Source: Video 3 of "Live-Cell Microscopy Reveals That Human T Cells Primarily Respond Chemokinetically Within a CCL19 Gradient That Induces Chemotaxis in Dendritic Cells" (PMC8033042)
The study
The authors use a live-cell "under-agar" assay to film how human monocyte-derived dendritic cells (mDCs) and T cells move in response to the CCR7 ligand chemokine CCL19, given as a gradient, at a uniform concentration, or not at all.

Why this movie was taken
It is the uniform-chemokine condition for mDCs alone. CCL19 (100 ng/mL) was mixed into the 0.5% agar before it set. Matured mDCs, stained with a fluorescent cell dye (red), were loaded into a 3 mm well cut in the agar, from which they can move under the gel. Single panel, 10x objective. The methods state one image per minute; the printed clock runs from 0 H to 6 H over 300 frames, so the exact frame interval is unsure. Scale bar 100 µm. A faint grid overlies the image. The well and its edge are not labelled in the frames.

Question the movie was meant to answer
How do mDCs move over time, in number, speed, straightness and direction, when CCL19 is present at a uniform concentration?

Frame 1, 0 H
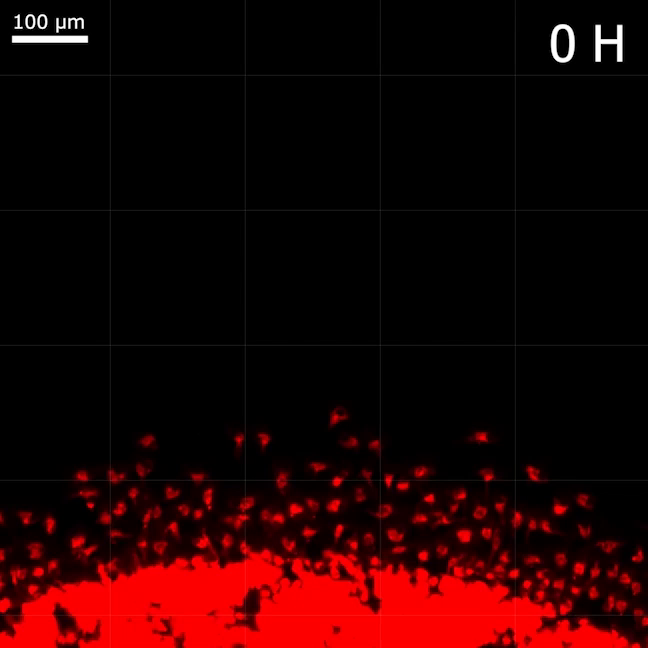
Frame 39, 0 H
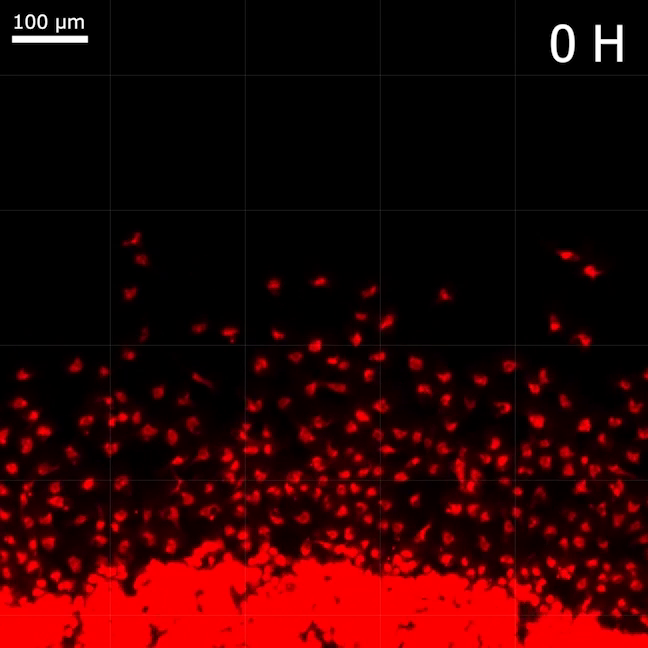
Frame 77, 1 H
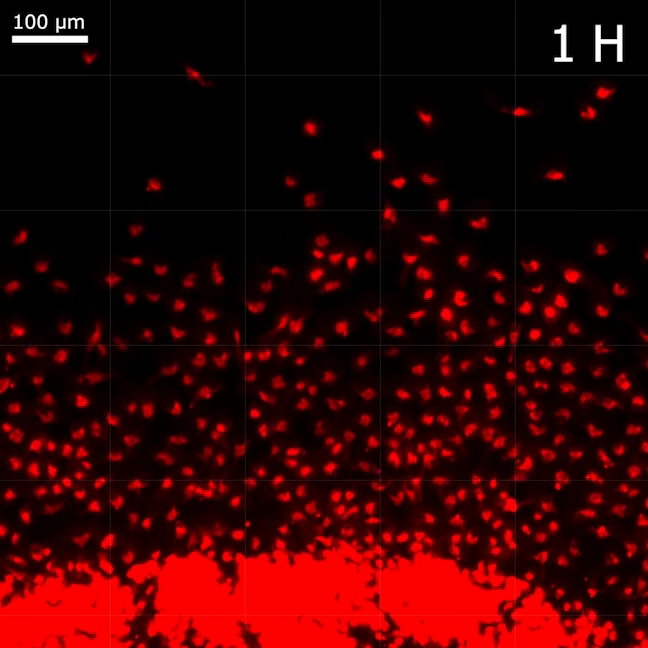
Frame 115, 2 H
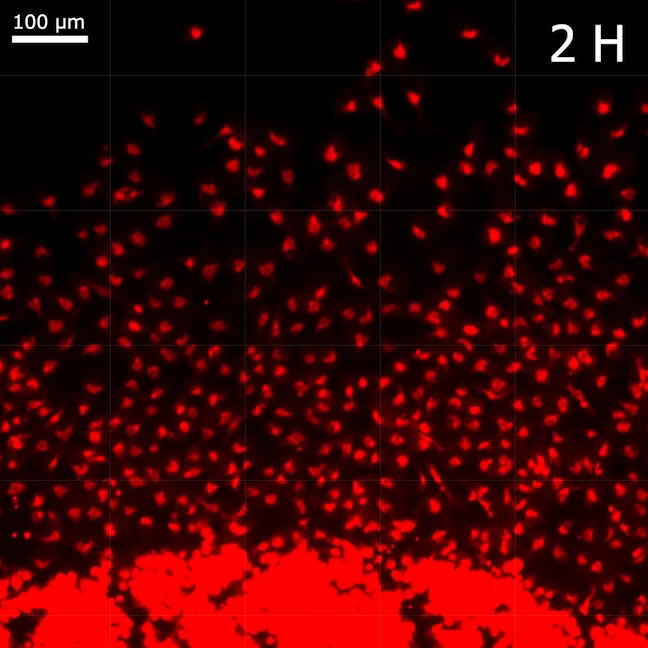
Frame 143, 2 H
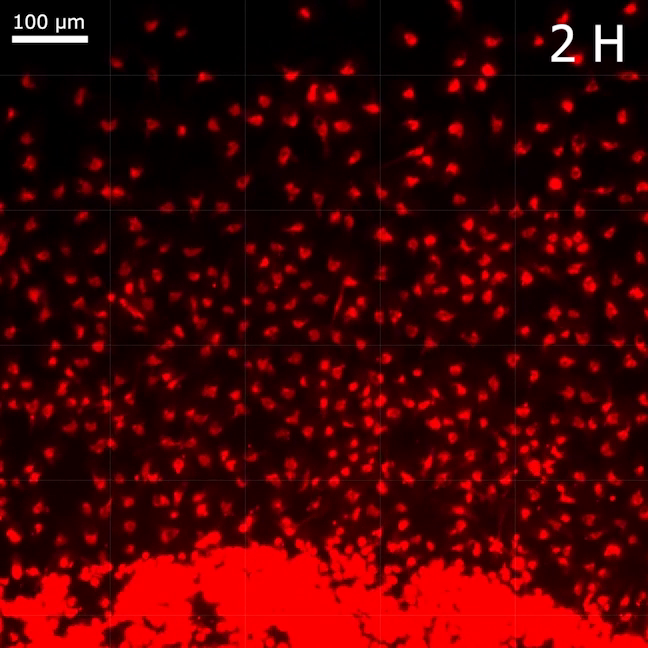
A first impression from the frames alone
Newly emerged cells also lose the outward heading, so the loss seems to follow a shared clock rather than each cell's time since exit. Seen (tracking in the notes): in the first hour about 99% of ten-minute stretches gain outward ground, including stretches by cells just out of the well. Late in the movie, outward drift is weak everywhere, and at frames 191-217 it is weakest beside the well, where the newest cells should be. Speed stays near 4 µm/min. Inference: if each cell simply left the well outward and then forgot its direction, cells beside the well should always be the best aligned. They are not, so something shared may have changed, such as a self-made CCL19 gradient that flattens, a density gradient that flattens, or desensitisation of all cells while they wait in the well. The notes list persistence run-out as an equal alternative, and this comparison weakens it. Returning cells mixed in near the well could produce the same pattern.

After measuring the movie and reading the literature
"Uniform" chemokine first guides cells outward, then fades
In gel meant to hold an even level of the attractant CCL19, dendritic cells at first head straight away from their well (130 of 147 newly emerged cells within 30 degrees), but five to six hours later only 8 of 18 do, as if an outward cue shared by all cells had faded.

What is not tested comes first: nobody imaged or perturbed CCL19 in this condition, so the cause below is inferred; the emergence claim rests on one movie.

Dendritic cells were placed in a well cut in gel containing CCL19 at a nominally even concentration. Cells with no gradient to read should wander. In the first hour they do not: 130 of 147 newly emerged cells head within 30 degrees of straight outward. Over all cells beyond 80 µm the outward cosine is 0.88, as high as the peak in the paper's gradient movies (0.86-0.87). By hours 4-6 only 17 of 45 newly emerged cells go that straight, and the cosine of all cells reaches 0.29 in the last hour, falling together from 40 to 600 µm. The first reader's main claim therefore holds.

The late value is what leaving a well gives for free. Simulated walkers with no cue score 0.59-0.71 on the same test, no-chemokine cells 0.53 (32 cells), late cells 0.54; the first hour's 0.94 is beyond all three.

Two details fail. Alignment is weakest only within 40 µm, in every hour, and speed declines modestly. Time since exit also matters, as much per hour as the clock, so forgetting or changing conditions farther out add to the fade.

Memory alone cannot hold the early heading: sideways motion is largely forgotten in seven minutes, yet heading lasts over an hour. Mouse dendritic cells lose direction within a minute without a gradient. Crowding does not predict heading. Desensitisation remains possible, though cells leaving late in gradient movie 6 keep 0.81.

I favour a fading outward CCL19 gradient. The Methods mention no CCL19 in the cell suspension, so the well may start chemokine-free; a diffusion model then gives the right pattern in space and time, but a small slope, which counts against mixing alone. Uptake by cells may add. A travelling self-made wave, as in Dictyostelium, leaves the rear undirected and the front directed; here the front is not better aligned.

The other uniform movie repeats the field-wide fade but has only 3 late exits. The paper plots falling straightness for uniform CCL19, omits the first hour and does not remark on outward heading. Labelled CCL19, or CCL19 in both well and gel, would decide. Until then, the uniform movies seen here are not a directionless control in their early hours.

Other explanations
1. Each cell leaves outward and then forgets, as the main cause: about 7%. For: age effect -0.105/h. Against: newly emerged cells themselves fall from 130/147 to 17/45 within 30 degrees; cue-free walkers with up to 20 min memory reach only 0.71, not 0.94.
2. Returning cells lower the average: under 5%. Against: first crossings still fall, and for cue-free walkers past exits should not matter. For: only 8 inbound track ends were found, so the exclusion is weak, and cells re-entering the saturated mass cannot be identified.
3. Density slope or crowding: about 4%. Against: random spread predicts 0.1-0.8 µm/min behind the sparse front, 3.5 seen at 0-1 h; neighbour asymmetry does not predict sideways heading (r 0-0.03). For: at the sparse early front predicted drift is large, on few cells.
4. Desensitisation of all cells: about 12%. For: clock-like, everywhere. Against: Video 6 exits at 4-6 h keep 0.81 (46/73 within 30 degrees); dose and exposure differ, so not excluded.
5. A repellent from the well mass: about 3%. For: would be shared and fade as it saturates. Against: exits are not straight without CCL19 (8/32), though few cells leave there.
6. Drift or tracking artefact: under 2%. Small sideways bias; same tracker gives low values in Video 2 and late peaks in Videos 1 and 6.

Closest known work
Nearest opened: PMC4794234 (passages), Dictyostelium under agarose in uniform folate: cells in a well make a gradient, move outward (cosine 0.49 at 1-2 h) and a growing share becomes undirected over 6 h. Same: assay, uniform start, outward heading, fewer directed cells with time. Differs: there front cells stay directed and rear cells do not; here heading fades together at all distances in view.
PMC4196730 (passages): melanoma cells disperse outward in uniform medium by breaking down LPA; depends on cell number; not contact inhibition.
PMC9395945 (passages): mouse DCs lose direction about 50 s after CCL19 gradient removal and about 20 s after a switch to uniform, so lasting heading needs a standing gradient.
PMC9234131 (passages): labelled CCL19 and dextran gradients differ in collagen.
PMC13061319 (abstract only): macrophages deplete C5a by endocytosis.
From memory, not found or opened: Alanko et al. 2023, Science Immunology, CCR7 as sensor and sink for CCL19 in DCs; possibly nearer than any above and could remove most novelty.
Left as new: human mDCs, and the simultaneous fade including newly emerged cells (one movie).

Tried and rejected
Density-slope drift and neighbour asymmetry. Inbound-track exclusion: only 8 ends found, weak. Probability of reaching +60 µm before falling back 20 µm: near 1 early, 6 cells late, unused. Green background in Videos 6 and 7 is lower near the well, but it fades everywhere and the dye is unidentified, so it is not evidence of mixing. First multi-movie tracking run returned nothing, redone. Video 7 late exits: 3 cells, so the exit claim is not carried over to it.

